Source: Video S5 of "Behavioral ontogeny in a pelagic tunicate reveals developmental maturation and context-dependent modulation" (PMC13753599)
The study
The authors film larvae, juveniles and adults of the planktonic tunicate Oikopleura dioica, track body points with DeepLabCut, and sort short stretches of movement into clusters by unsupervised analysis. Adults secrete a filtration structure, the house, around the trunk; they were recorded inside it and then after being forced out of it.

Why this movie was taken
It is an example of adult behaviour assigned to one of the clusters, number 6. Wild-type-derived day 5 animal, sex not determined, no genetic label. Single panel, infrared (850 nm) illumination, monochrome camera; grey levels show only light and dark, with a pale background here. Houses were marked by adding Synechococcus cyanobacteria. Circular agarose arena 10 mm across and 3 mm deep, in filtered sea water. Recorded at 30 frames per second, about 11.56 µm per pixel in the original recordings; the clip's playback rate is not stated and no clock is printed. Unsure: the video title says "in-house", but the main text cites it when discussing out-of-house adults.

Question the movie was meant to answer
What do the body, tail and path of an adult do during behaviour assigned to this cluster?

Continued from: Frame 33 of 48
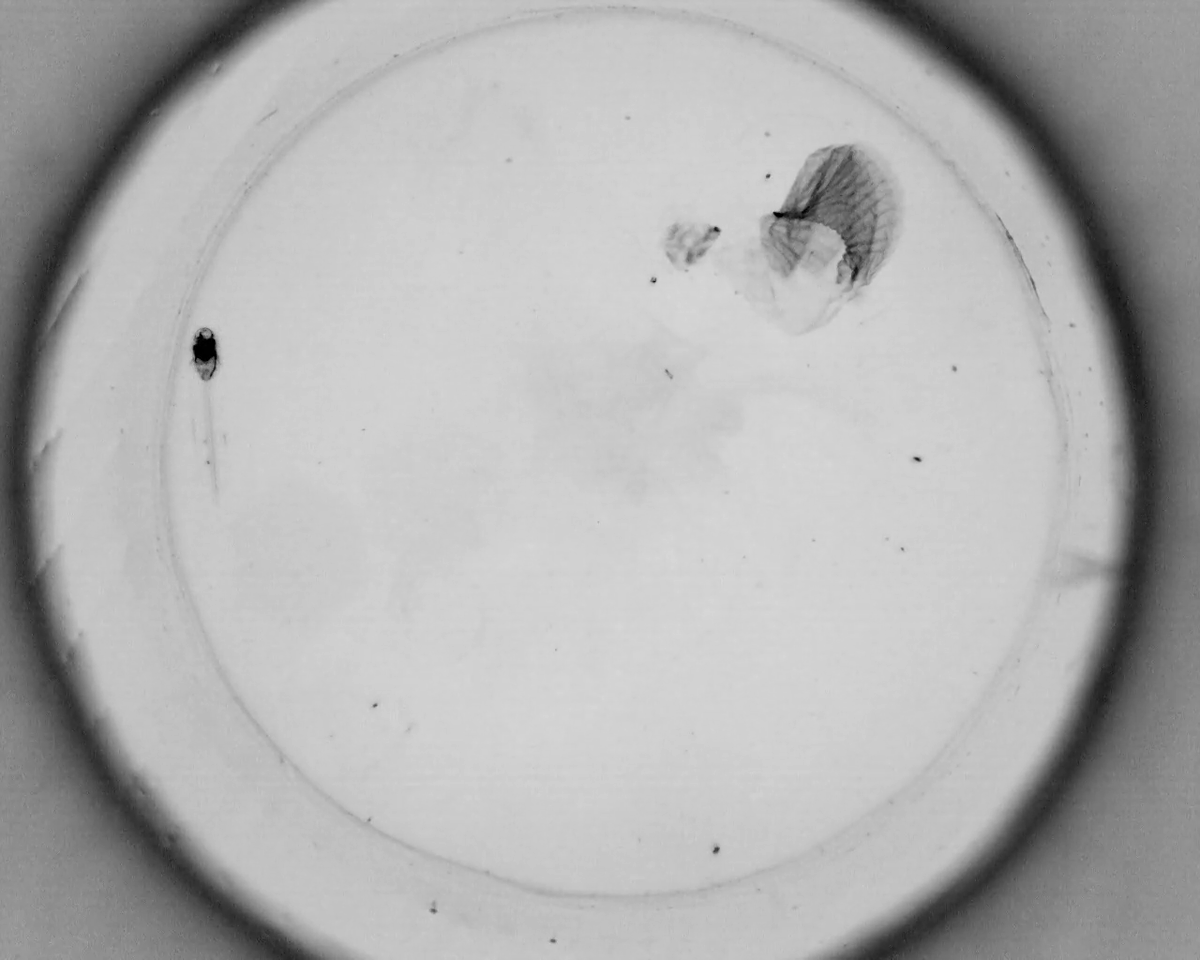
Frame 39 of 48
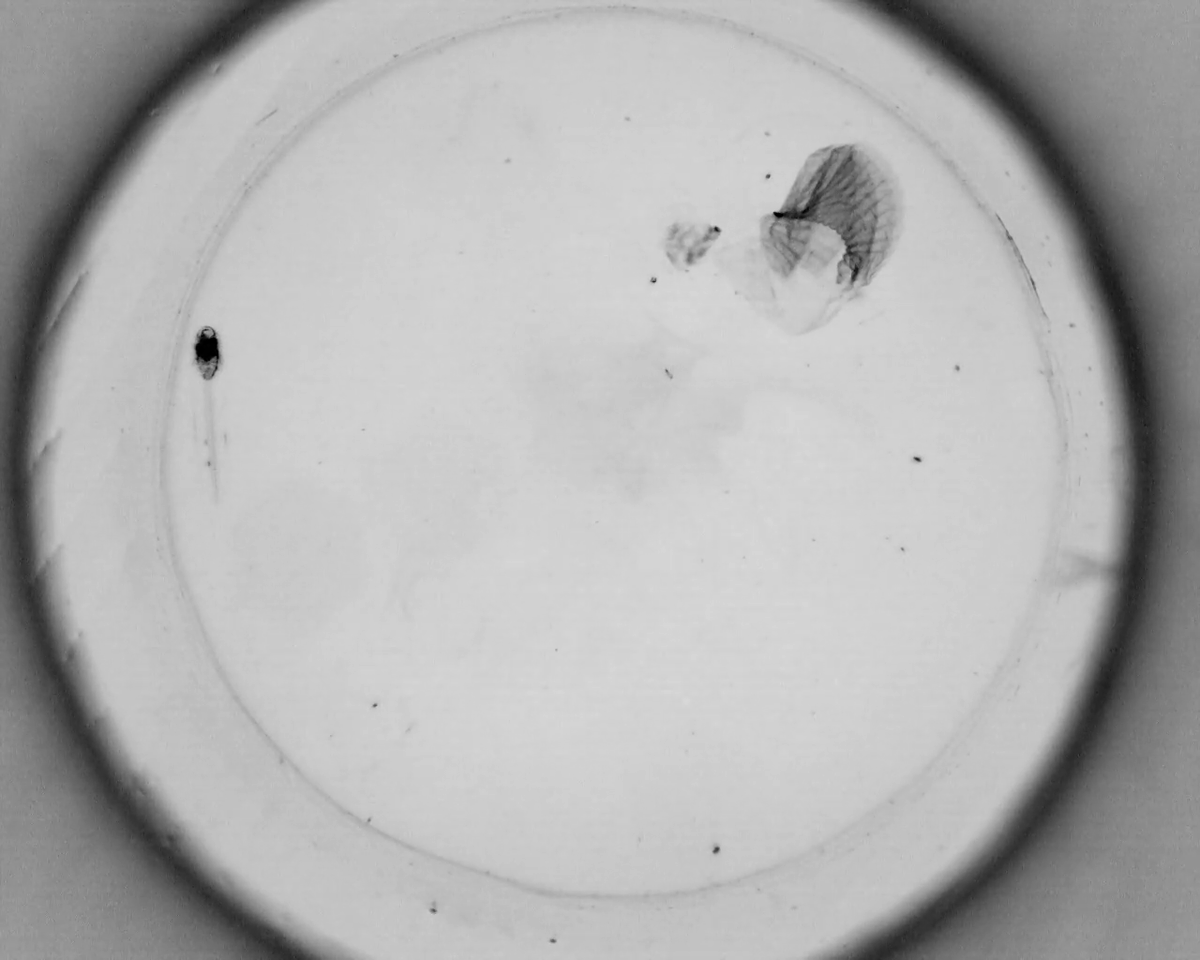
The adult is still paused: through six further frames the tail stays straight and the trunk shifts only about 0.03 mm, with no new stroke or turn. This strengthens the resting reading, because beats in any plane should recoil the small trunk, and sampling them at one phase this many times is very unlikely. The tail muscles are therefore probably silent, with motor output from the caudal ganglion and nerve cord suppressed or absent, while the notochord keeps the relaxed tail extended. The tiny shift, if real, is no more than passive drift.

Two small dark spots keep their place along the distal half of the tail. They may be the paired subchordal cells characteristic of *O. dioica*, although attached particles would look similar.

The trunk outline does not swell, so there is no sign of house inflation during this pause. Heartbeat and pharyngeal cilia are not resolved; "rest" here means only that locomotion has stopped.

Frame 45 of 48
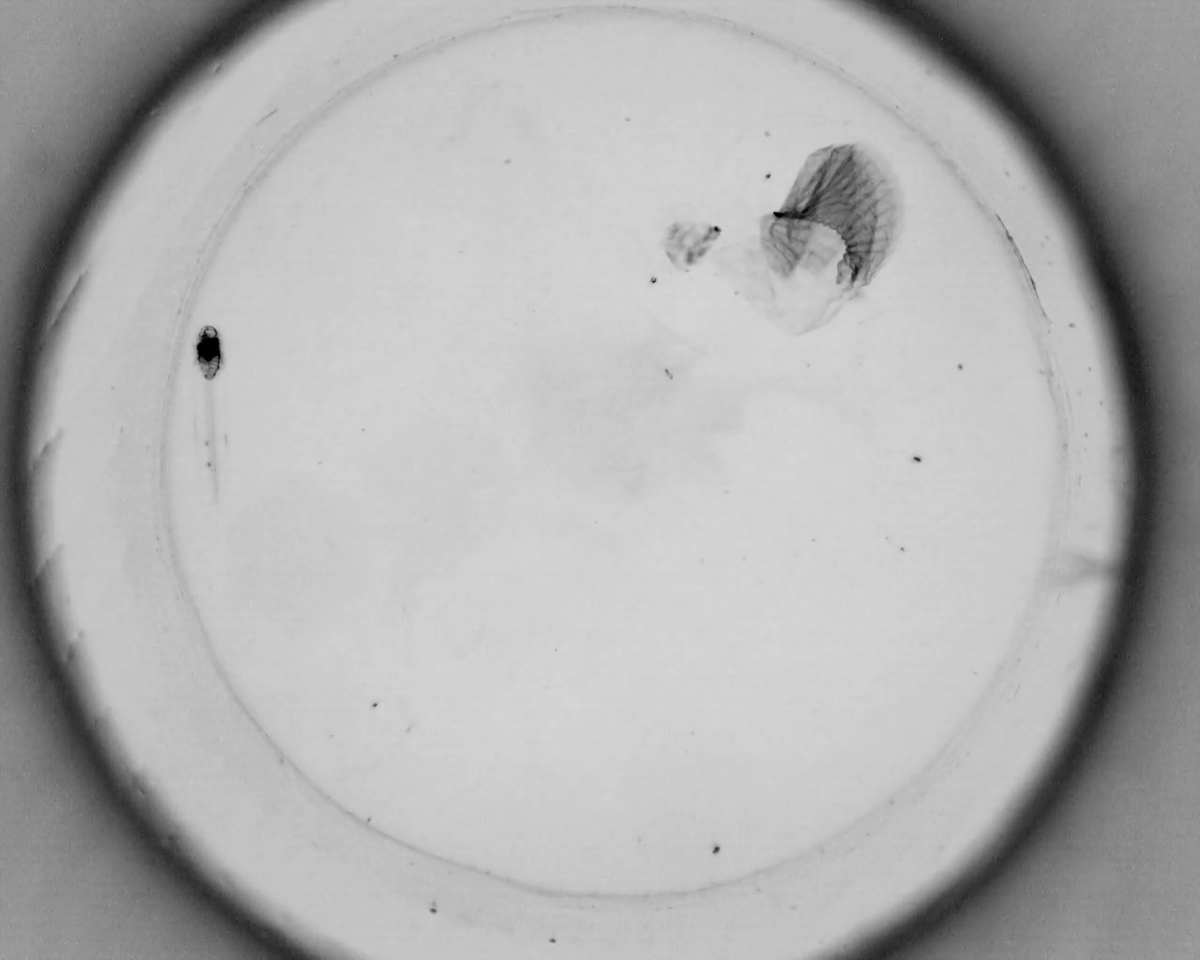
The adult remains paused, with its swimming muscles probably still inactive. Over six more frames the tail stays straight behind the trunk, and the leading cap, gut and trailing lobe keep their arrangement, so there is no sign of yaw, roll or a small tail twitch. The trunk shifts by only about 0.02 mm toward the interior, in small even increments. A loose particle across the arena drifts steadily in the same direction, about twice as far, while others stay put, so slow water movement could account for the shift.

The lasting pose suggests that no motor drive is reaching the tail, with the notochord keeping the relaxed tail extended. The trunk stays equally sharp, so the animal is not visibly sinking; it may be resting on the arena floor or be close to neutrally buoyant. The house rudiment, if present, still shows no swelling. The pause is therefore a sustained part of this clip, following the swimming bout, rather than a momentary gap between strokes.

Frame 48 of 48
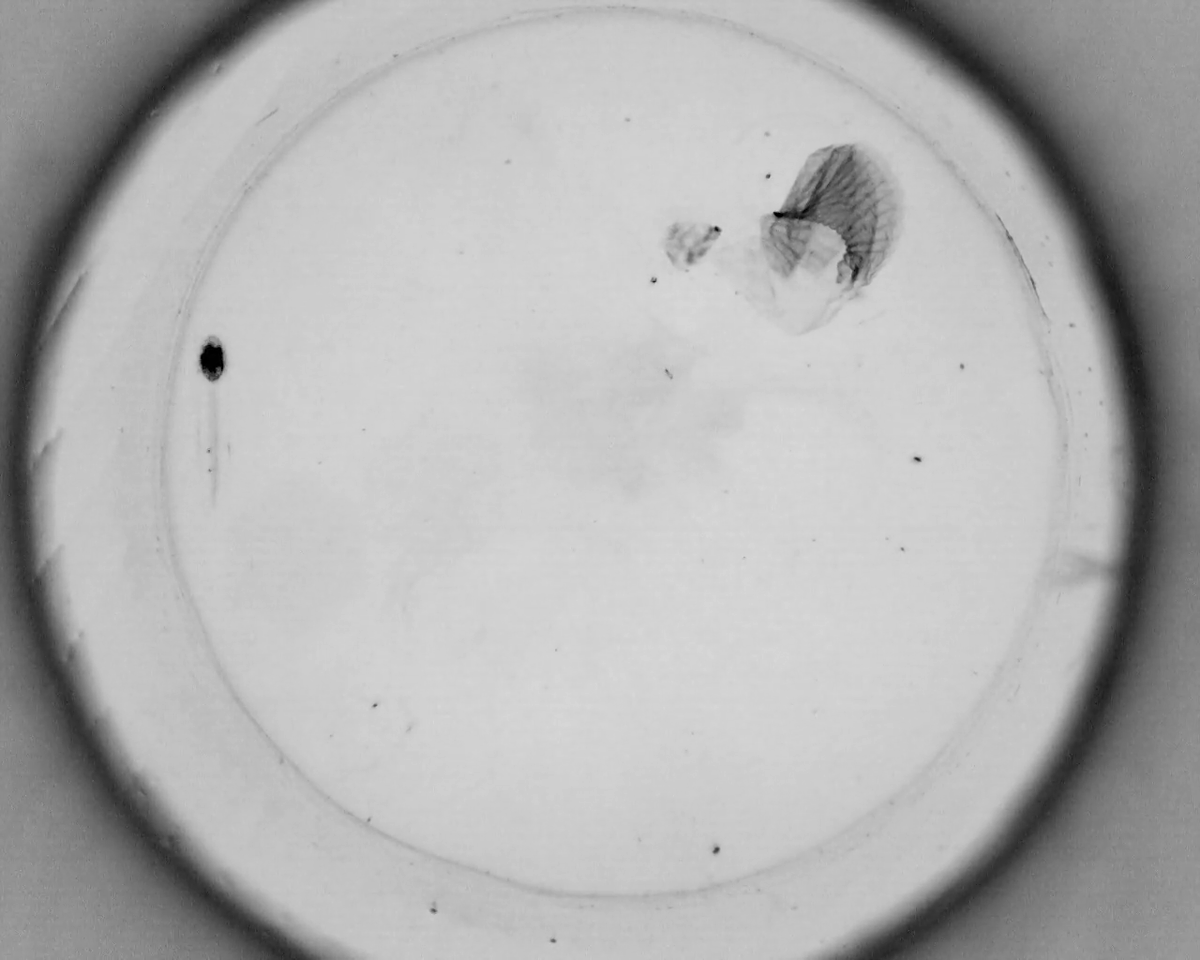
The pause ends: the adult's tail muscles probably fire again, in a stroke toward or away from the camera. The pose first holds, then within one frame the trunk slips about 0.2 mm tailward while the visible tail shortens by roughly a quarter. The tail then regains its full length, and the trunk recovers about half the lost ground and looks rounder, as if pitched toward end-on. Drift cannot explain this, because the house and nearby particles stay put. Recoil from an out-of-plane bend fits, and it resembles the rocking before the pause, supporting vertical beating there.

The two spots and flanking streaks move with the tail, so they belong or adhere to it, consistent with subchordal cells and fin margins.

The trigger is unseen, and the clip ends too soon to tell a twitch from a new bout. This example therefore combines tail bending, trunk rocking and wall-following travel with a long pause, so cluster 6 is not simply steady swimming here.

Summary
An adult *Oikopleura* swims when its tail muscles bend the notochord-stiffened tail, pushing water backward. This animal was apparently outside its house: a discarded-looking house stayed empty across the arena. No clock or playback rate is given, so times are frame numbers; a steadily drifting particle shows that the frames are evenly spaced.

In frames 1–14 the tail hooked, opened and occasionally bent the opposite way, while the small trunk swung and rolled beside the wall with little net progress until a jump along the wall at frame 14. In frames 16–23 the same machinery produced travel along the wall. Bends appeared to pass tailward and alternate in sense, probably through alternating muscle bands, and steps reached about 0.8 mm, one and a third trunk lengths (frames 19–20), before shortening. By frames 22–23 the trunk was in line with its path, probably gonad end first with the mouth trailing. In frames 24–28 the trunk rocked back and forth, probably because the animal had rolled and was beating toward and away from the camera.

From about frame 30 it paused, tail straight, and it held still through frame 46. A jerk at frame 47, probably one out-of-plane stroke, was partly undone by frame 48.

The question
Partly. The adult's tail makes large hooks, C-shapes and shallow S-shapes, while its trunk yaws and probably rolls (frames 2–20). Its path first wavers near the wall, then follows the wall over about a sixth of the arena's circumference (frames 16–27), and ends in a long stationary pose with a straight tail (frames 30–46).

The movie does not show which of these phases carries the cluster 6 label, so swimming, rocking and pausing cannot each be assigned to it. Beat rate is unmeasurable here. If every recorded frame is kept, at 30 per second, the fastest travel would be about 24 mm per second and the pause a little over half a second, but the rate is not stated. One animal cannot define a cluster. The empty house in every frame favours out-of-house behaviour, despite the title.

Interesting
1. The beat plane seems to change from side-to-side to vertical around frames 22–26. The appendicularian tail is known to be twisted about a quarter turn relative to the trunk, so a roll of the whole body would suffice. Moderately sure. Two synchronized cameras would test this, and would show whether overhead tracking splits one gait into different clusters.

2. The adult follows the wall closely during its fastest run. This could be touch-guided steering through trunk mechanoreceptors, or passive trapping by a curved boundary. Langerhans cells, which trigger escape, sit at the rear of the trunk (PMC3682859), which is probably the end that leads here. The path is clear; the cause is not. Compare larger arenas, differently curved walls and animals with the receptors ablated.

3. The pause is long and ends in an isolated jerk, which could be spontaneous motor output restarting or a response to an unseen stimulus. Fairly sure of the pause, unsure of the trigger. Longer high-speed recordings, with calcium imaging of the caudal ganglion and tail muscles, would test it.

